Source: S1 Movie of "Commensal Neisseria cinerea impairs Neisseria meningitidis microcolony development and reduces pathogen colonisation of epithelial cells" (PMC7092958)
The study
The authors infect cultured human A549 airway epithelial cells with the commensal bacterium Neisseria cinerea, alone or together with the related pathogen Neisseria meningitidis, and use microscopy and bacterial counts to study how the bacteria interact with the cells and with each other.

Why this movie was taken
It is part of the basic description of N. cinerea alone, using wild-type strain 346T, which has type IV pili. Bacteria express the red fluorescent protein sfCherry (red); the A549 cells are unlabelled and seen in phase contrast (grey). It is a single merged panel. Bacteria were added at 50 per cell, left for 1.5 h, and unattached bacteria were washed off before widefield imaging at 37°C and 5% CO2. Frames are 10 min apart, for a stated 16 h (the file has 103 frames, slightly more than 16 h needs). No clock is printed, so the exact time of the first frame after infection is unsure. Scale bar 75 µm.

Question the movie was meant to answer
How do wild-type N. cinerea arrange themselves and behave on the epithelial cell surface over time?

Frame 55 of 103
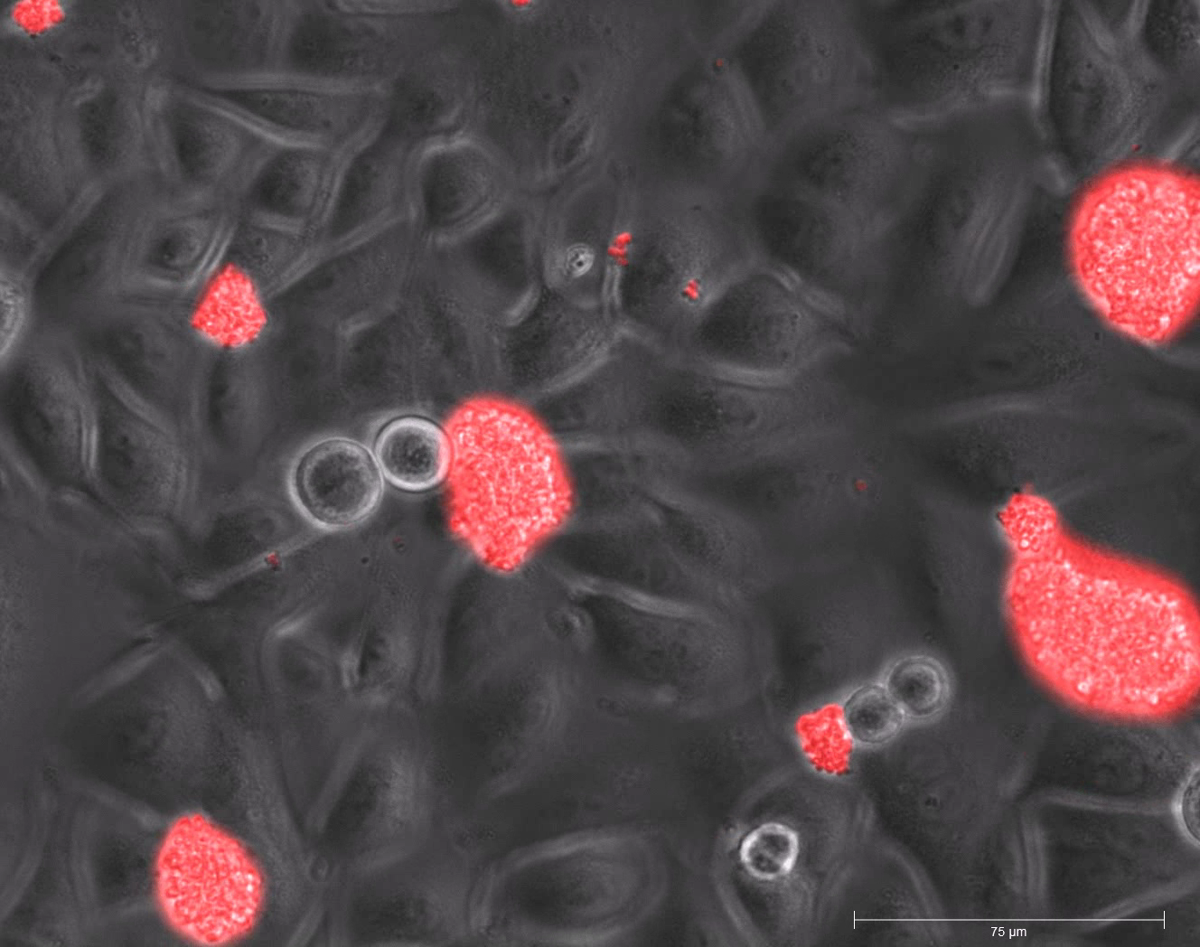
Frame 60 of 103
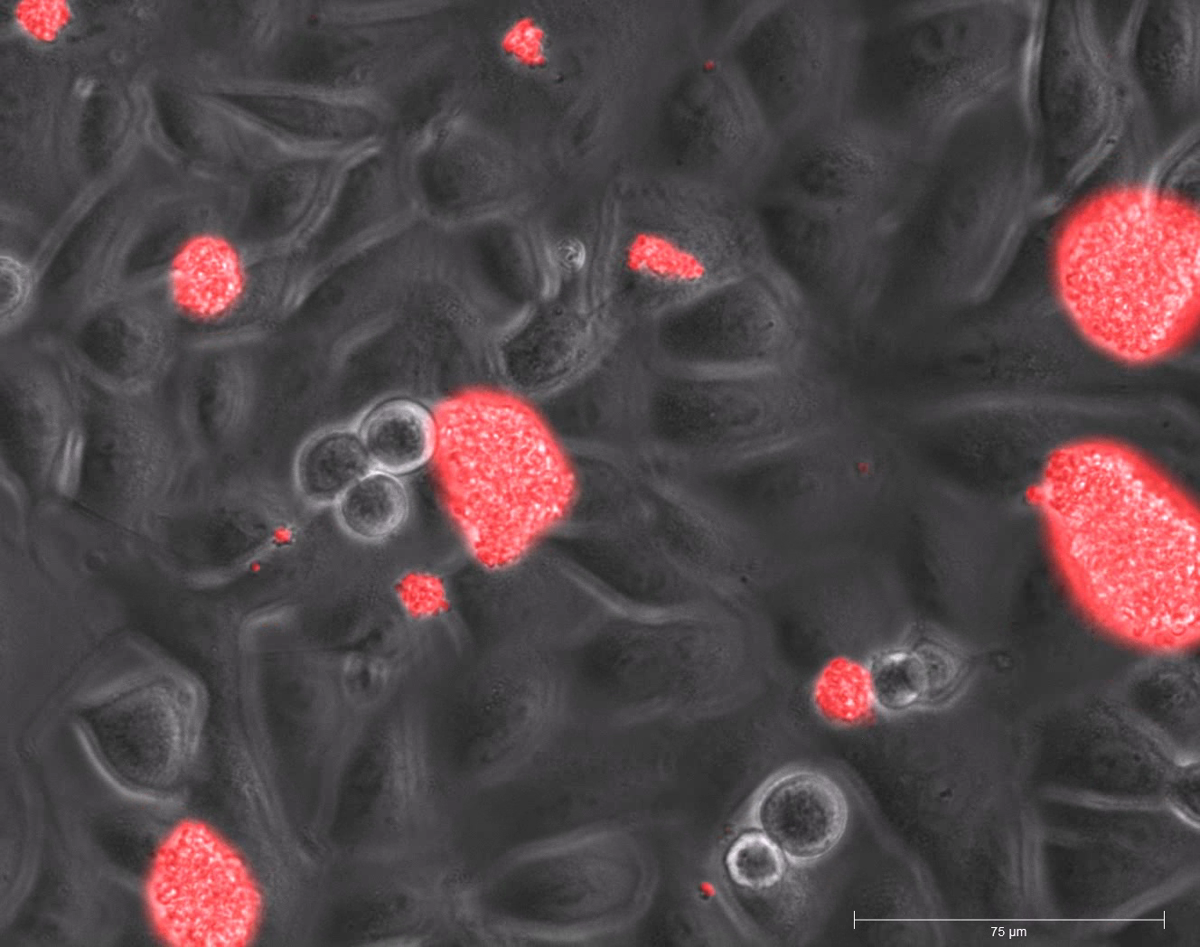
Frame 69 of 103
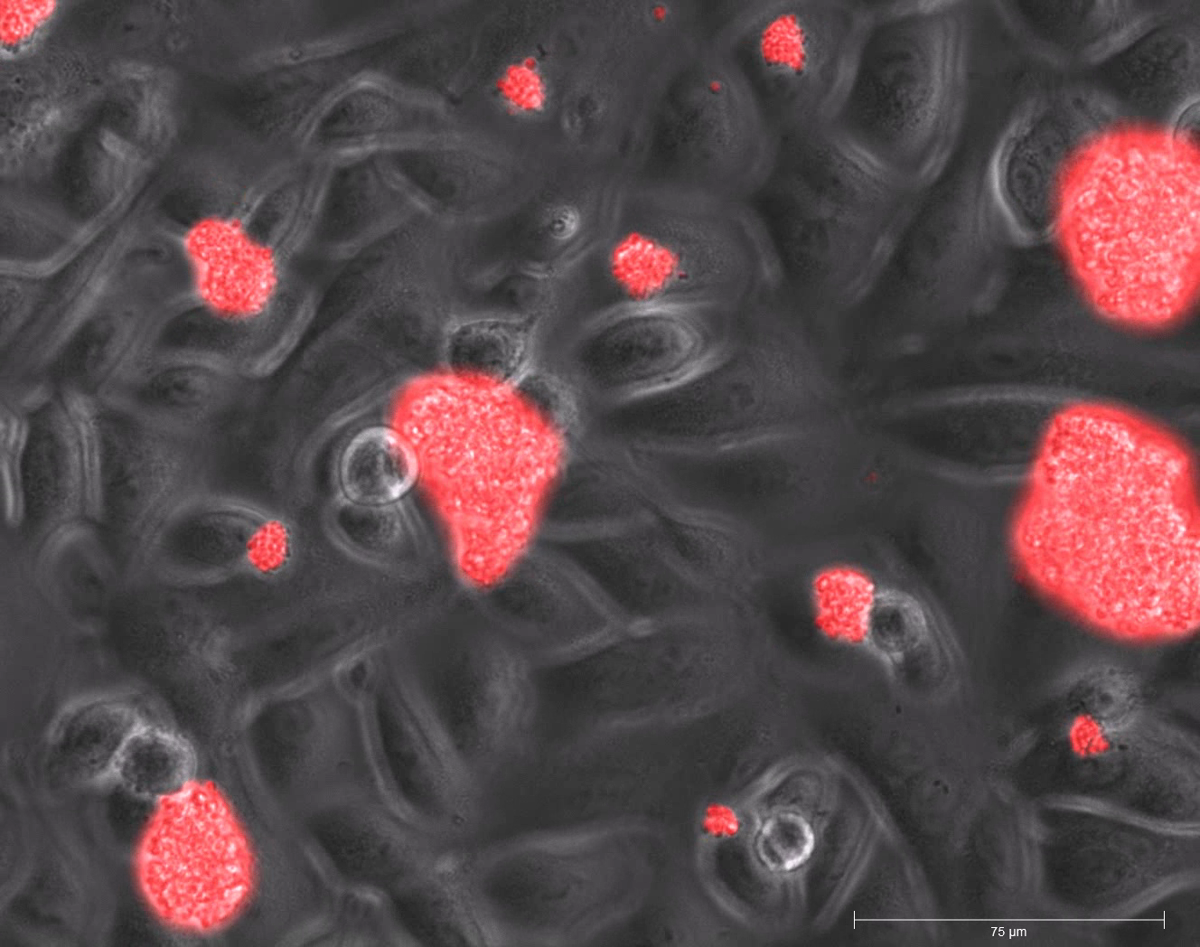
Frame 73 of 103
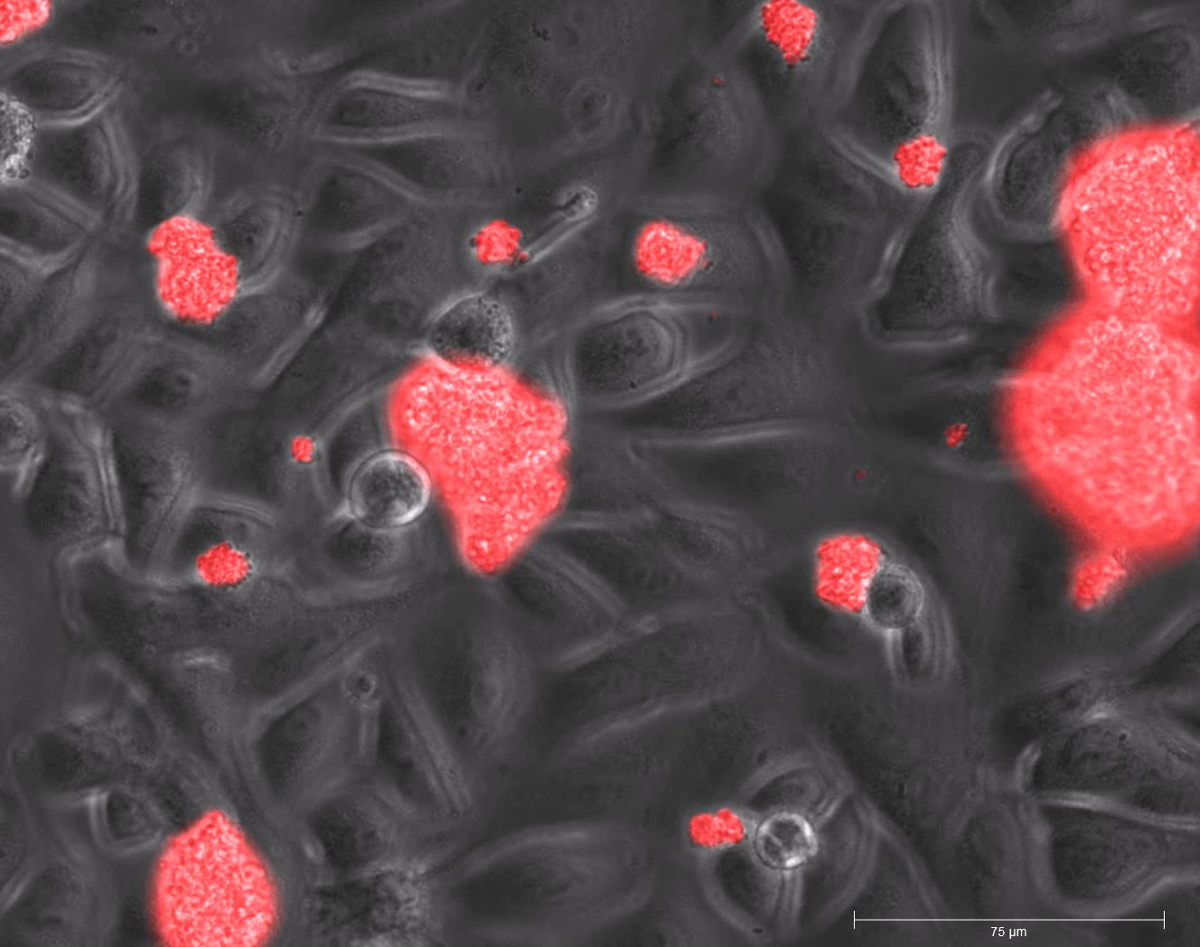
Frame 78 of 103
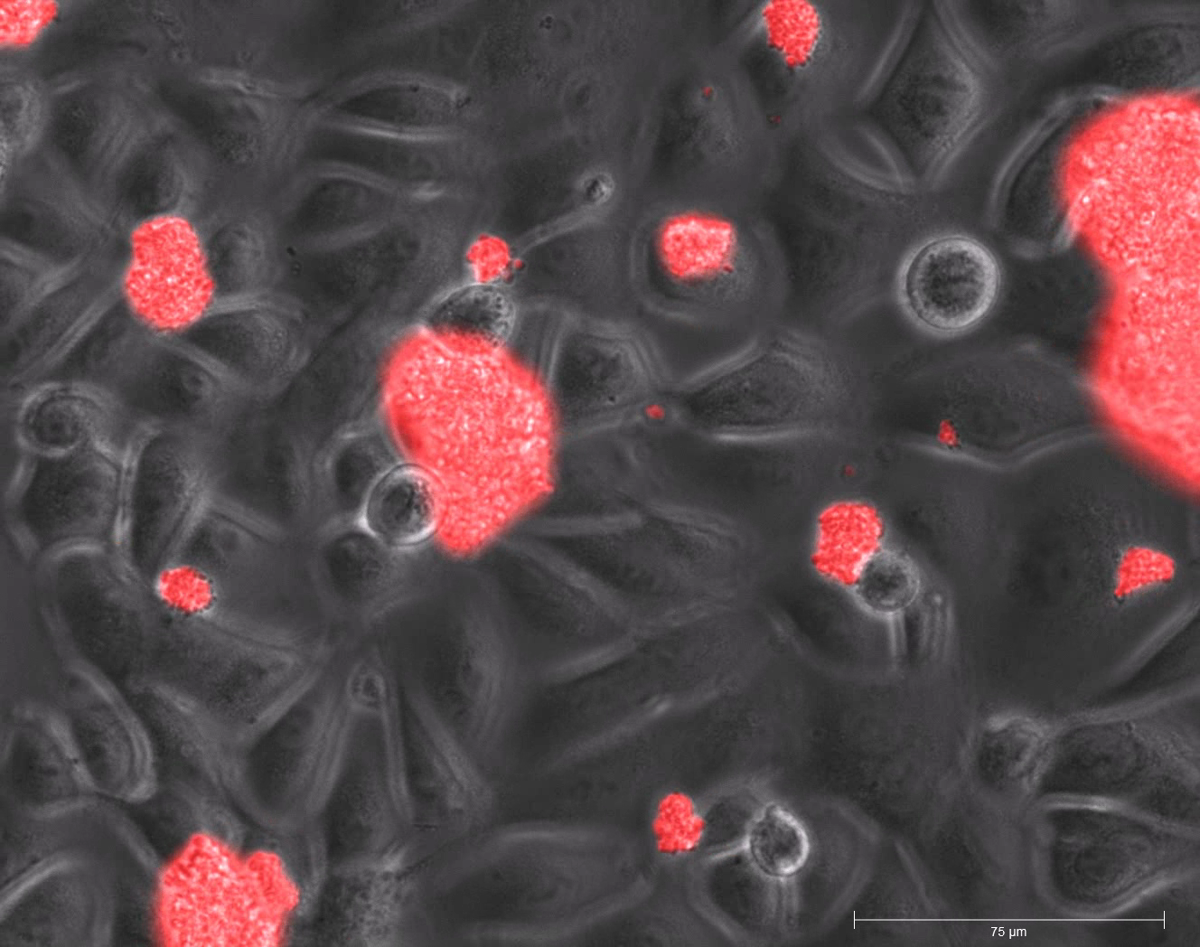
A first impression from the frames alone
A colony-touching daughter cell fails to respread for almost nine hours while its sister flattens. Seen: a mitotic cell with a cluster at its margin splits around frame 50. The daughter away from the cluster begins to flatten by about frames 60-65. The daughter against the cluster stays a compact ball about 14 µm wide to the last frame (about 530 min), with the growing colony always against it. Other daughters in this field usually flatten much sooner, and the notes follow the colony but not this persistent rounding. Established: neisserial type IV pili and microcolonies can remodel host cortex and adhesion. Inference: a colony attached at mitotic exit could block respreading by occupying adhesion sites or stiffening the cortex. It could also be a failing daughter, or a ball resting on another cell. Against a general effect, other daughters touching colonies do flatten, and this is one cell.

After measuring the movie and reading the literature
One daughter cell stays round beside bacteria
After a lung-derived cell divided beside a bacterial colony, the daughter touching the colony stayed a ball for nine hours while its sister flattened; this one film cannot show whether the colony caused it, because other cells stay round for hours without a colony and three of five daughters touching colonies spread normally.

The tests that would settle cause could not be run: there is no uninfected movie, no membrane, chromatin or death marker, and no depth information. What follows separates what is seen from what is inferred.

Seen: the observation holds, for one cell. A round A549 cell with a small N. cinerea cluster on its margin cleaves at f48-49. The far daughter is flat by about f63-66; the daughter against the cluster stays a ball of about 14 µm to the end, about nine hours, always in contact with the growing colony. Two details matter. The spread sister comes to lie at or under the ball, and the sister itself retracts at f93-103.

Does the colony prevent respreading? The counts disagree. Against: 3 of 5 colony-touching daughters spread in about 1-1.7 h, including one pressed against a very large colony at f65-66. Four other balls stay round 5-16.7 h, with no large colony touching for 5 h or more; one of them then spreads with a cluster attached. Two colony-free touching round pairs split in fate like the focal pair. In the pilus-null movie, without microcolonies, a ball stays round for all 103 frames, though bacteria touch it from about f10.

For: all 12 daughters of the six divisions watched without a colony touching at cleavage flattened within about 2.5 h, so none stayed round over 3 h, against 2 of 5 colony-touching daughters. The second slow one, from f31-32, lagged its sister by about 11-14 frames before spreading. The comparison is post hoc: p = 0.07, or 0.25 without the focal cell. The four balls were round from the first frames, so their origin is unknown and they are an imperfect control.

Inferred: I favour delayed or failed respreading on top of a sister, with the colony as bystander, at about 60%. Unequal respreading of sisters and out-of-plane division are known effects of oncogenic Ras (PMC7614879), and A549 carry mutant KRAS (established knowledge). A colony effect keeps about 22%, and a dying or arrested daughter about 13%; phase contrast cannot decide between life and death.

The source paper does not discuss host-cell division or rounding in the passages searched; its Fig 4 shows many round cells with both strains. Related Neisseria work concerns prolonged mitosis with gonococci (PMC4252111) and reduced motility with meningococci (PMC2729722). What is left as new is a single instance. Many daughter pairs with and without clusters, in infected, pilus-null and uninfected wells, would decide it.

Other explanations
1. Colony delays or blocks respreading, about 22%. For: contact from before cleavage to the end (57/57 tracked frames); slow in 2 of 5 touching daughters versus 0 of 12 others; in f31-32 the colony daughter lags its sister by about 11-14 frames; an S3 colony-touching cell stays round. Against: 3 of 5 touching daughters spread normally; ball #6 spread with a cluster on it; colony-free balls and split pairs exist; post hoc, p = 0.07, and 0.25 without the focal cell.
2. Dying or arrested daughter, about 13%. For: ball #3/9 stayed round over 13 h and then blebbed apart; the sister retracts at f93. Against: no blebbing or shrinkage by f103. Interior correlation 0.89-0.91 versus 0.78-0.90 in other balls does not separate live from dead.
3. A different cell or a tracking mistake, about 3%. Against: continuous view from cleavage.
4. Remainder, about 2%. Reverse cause (clusters lodge on already round cells) is compatible with the best explanation: small clusters reach #6 and #3 when already round; in the focal pair, however, the cluster was there before cleavage.

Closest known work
Nearest: PMC7614879 (opened): oncogenic HRas makes daughters respread asymmetrically and divide out of plane in MCF10A. Same: one sister spreads, the other lags. Differs: no infection, not A549, and a nine-hour ball is not its readout.
PMC4252111 (opened): N. gonorrhoeae prolongs mitosis (most controls 1 h, some infected up to 2 h 45 min). Differs: intracellular pathogen, prophase to cytokinesis, not respreading.
PMC2729722 (opened): PilC1-mediated meningococcal adhesion sharply reduces epithelial motility. Differs: a word search found nothing on spreading, rounding or mitosis.
PMC10165398 (abstract only): loss of adhesion rounds interphase cells.
PMC7092958 (source, opened): does not treat host-cell fate.
Left as new: one instance beside a commensal microcolony, cause untested.

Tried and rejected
First ball tracker fitted too small a radius and lost the ball after f92; its sizes are not used. Ring detection in S2/S3 breaks under bacterial cover, so those durations rest on montages. Interior correlation failed as a live/dead proxy. My first version called the colony reading not supported on the strength of the round balls; counting the remaining divisions gave 0 of 12 versus 2 of 5 and weakened that, so it is now cannot tell. Searches found no paper on attached bacteria blocking daughter respreading.

